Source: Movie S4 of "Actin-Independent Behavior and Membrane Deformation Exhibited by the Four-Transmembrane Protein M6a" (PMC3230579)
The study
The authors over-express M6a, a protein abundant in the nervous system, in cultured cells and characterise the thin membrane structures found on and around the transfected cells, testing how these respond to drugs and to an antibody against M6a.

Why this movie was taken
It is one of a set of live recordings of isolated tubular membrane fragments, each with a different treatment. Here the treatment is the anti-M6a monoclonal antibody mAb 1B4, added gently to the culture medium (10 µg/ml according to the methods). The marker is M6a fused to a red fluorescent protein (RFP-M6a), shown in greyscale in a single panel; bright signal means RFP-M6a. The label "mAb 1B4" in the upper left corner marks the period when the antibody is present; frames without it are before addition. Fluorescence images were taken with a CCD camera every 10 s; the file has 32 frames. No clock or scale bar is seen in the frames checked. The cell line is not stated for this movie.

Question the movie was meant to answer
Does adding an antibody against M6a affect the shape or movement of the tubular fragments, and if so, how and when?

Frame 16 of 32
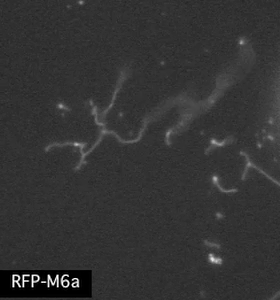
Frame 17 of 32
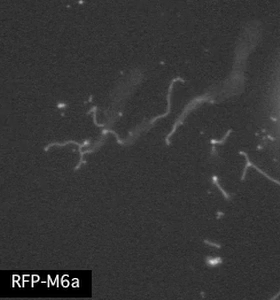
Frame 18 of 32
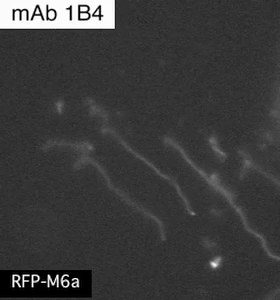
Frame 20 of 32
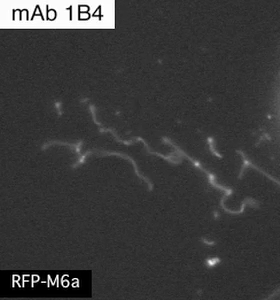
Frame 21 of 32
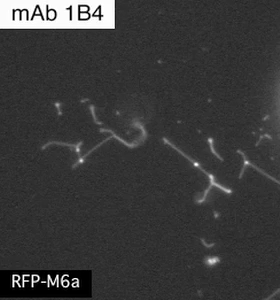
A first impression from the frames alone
The small two-armed piece shows only one arm from antibody addition onward, perhaps the earliest zippering. Before antibody this piece has two arms leaving a bright junction, often on opposite sides (frames 2, 4, 6, 16). From frame 18 a single tail leaves the same bright point, and a second arm is never clearly seen again. The later V (frames 24-30) bends partway along that tail, away from the bright point, so it is a fold in one strand and not the two original arms closing, as note 18 assumed. The addition flow would lay both arms parallel, and antibody could then bond them side by side within 10-20 s, well before the large clump forms. The second collapse at frame 31 would be a further step on an already zipped pair. Alternatives are that flow broke off the shorter arm, that it was absorbed into the bright end, or that it stays out of focus.

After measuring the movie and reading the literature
Antibody makes two membrane arms lie as one
In one small two-armed membrane fragment, adding an antibody against M6a is followed by the two arms appearing as a single strand that is about twice as bright near its base, with no loss of total signal, so the missing arm is still there.

M6a-rich tubules shed by cells wave freely in the medium. One small piece in this movie has a bright head and two arms, about 22 and 16 px long. The first reader saw only one arm after antibody and proposed that the two had zipped together.

The limits come first. This is one piece. Bridging cannot be tested without a Fab or control antibody. Two checks I hoped would decide the matter did not. A step in brightness at the short arm's end is clear in only 3 of 6 frames, and single arms also pass that test because of glow from the head. Staying together is not proof of a bond either: in movie S5, without this antibody, a pair looked single for about 27 images before opening.

What is seen is firm. Two strands leave the head in 10 of 17 frames before antibody and in 0 of 13 frames from 18 to 30. The remaining tail is brighter near the head, 326-397 per pixel in frames 21-26, where the long arm alone gave 196-218; the short arm gave about 146. The tail is 1.4-2.2 times brighter near the head than near its tip in 6 of 6 frames, against at most 1.22 in 7 of 7 frames of single tails. Total signal does not fall, the head does not gain at frames 21-23, and fixed tubules nearby do not change. So the short arm was not lost, swallowed or out of focus. The later V is a fold in the tail, as the reader said.

Lying side by side is the simplest account, at 0.65. The main rival is that the arms fused or that membrane was drawn into one thicker tail. It gains from the continued brightening to frame 26 and from another arm in this movie that brightens well beyond doubling at nearly constant length. The reader's timing is not supported: in frames 18-19 flow lays all free tubules one way and the image is blurred, so evidence starts at frame 21.

The paper says the tubules 'shrank and consolidated', and its Fig 2E shows one branched fragment closing to one bright rod in 20 s. The outcome is therefore in print. Zippering by adhesion is known for axons. What remains is small: in one piece, the vanished arm can be accounted for along the other before the final collapse at frame 31. Repeating this with Fab, which cannot bridge, would decide the cause.

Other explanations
1. Arms fused, or short-arm membrane drawn into a thickened, tapering tail: 0.22. For: taper fits as well or better in frames 21-23; near-head signal keeps rising to frame 26; elsewhere in this movie an arm of nearly constant length (18-20 px) brightens from 474 to about 640 per px over frames 21-26, against about 180 for the adjoining single stretch. Against: signal at frames 21-24 sits near the two-arm sum.
2. Alignment by flow or chance, no bond: 0.08. Likely for 18-19. For: S5 pair. Against: the arms stay one strand in 10 of 10 frames 21-30 after flow stops.
3. Short arm broken off: 0.02. Total conserved, near-head signal raised.
4. Short arm drawn into the head: 0.02. Head unchanged in 21-23; it gains only later, as the tail folds.
5. Short arm out of focus: 0.01. The remaining strand would stay at single-arm brightness.

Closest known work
Nearest opened: PMC3230579 (source; passages and Figs 2, 4, 8). Same antibody, same tubules, and Fig 2E already shows arms of one fragment closing to one bright rod. Left as new: evidence in one piece that the vanished arm is still present along the other, before collapse.
PMC5478281 (passages opened): axon shafts zipper when adhesion outweighs tension. Same geometry; living axons, no antibody.
PMC4699001 (not opened, abstract only): axon zippering and model; same difference.
PMC9764410 (not opened, abstract only): cross-linked cholera toxin fuses vesicles; a multivalent binder, but vesicles, not tubules.
No direct match in checks.

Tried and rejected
Step-against-taper fitting: rejected as evidence, since single arms pass it too. Disc total with global background: too noisy, replaced in a check. Box sum at the three-way tubule rose (6021 to 8376) while its arms per length did not; unexplained. S5 pair against a neighbouring strand: 163 vs 137 and 151 vs 143, no clear doubling; its strip signal stays 144-179 through closing and opening, which fits a pair present throughout but does not prove it. S2 frame 13 segment crossed a bright spot (sd 149).

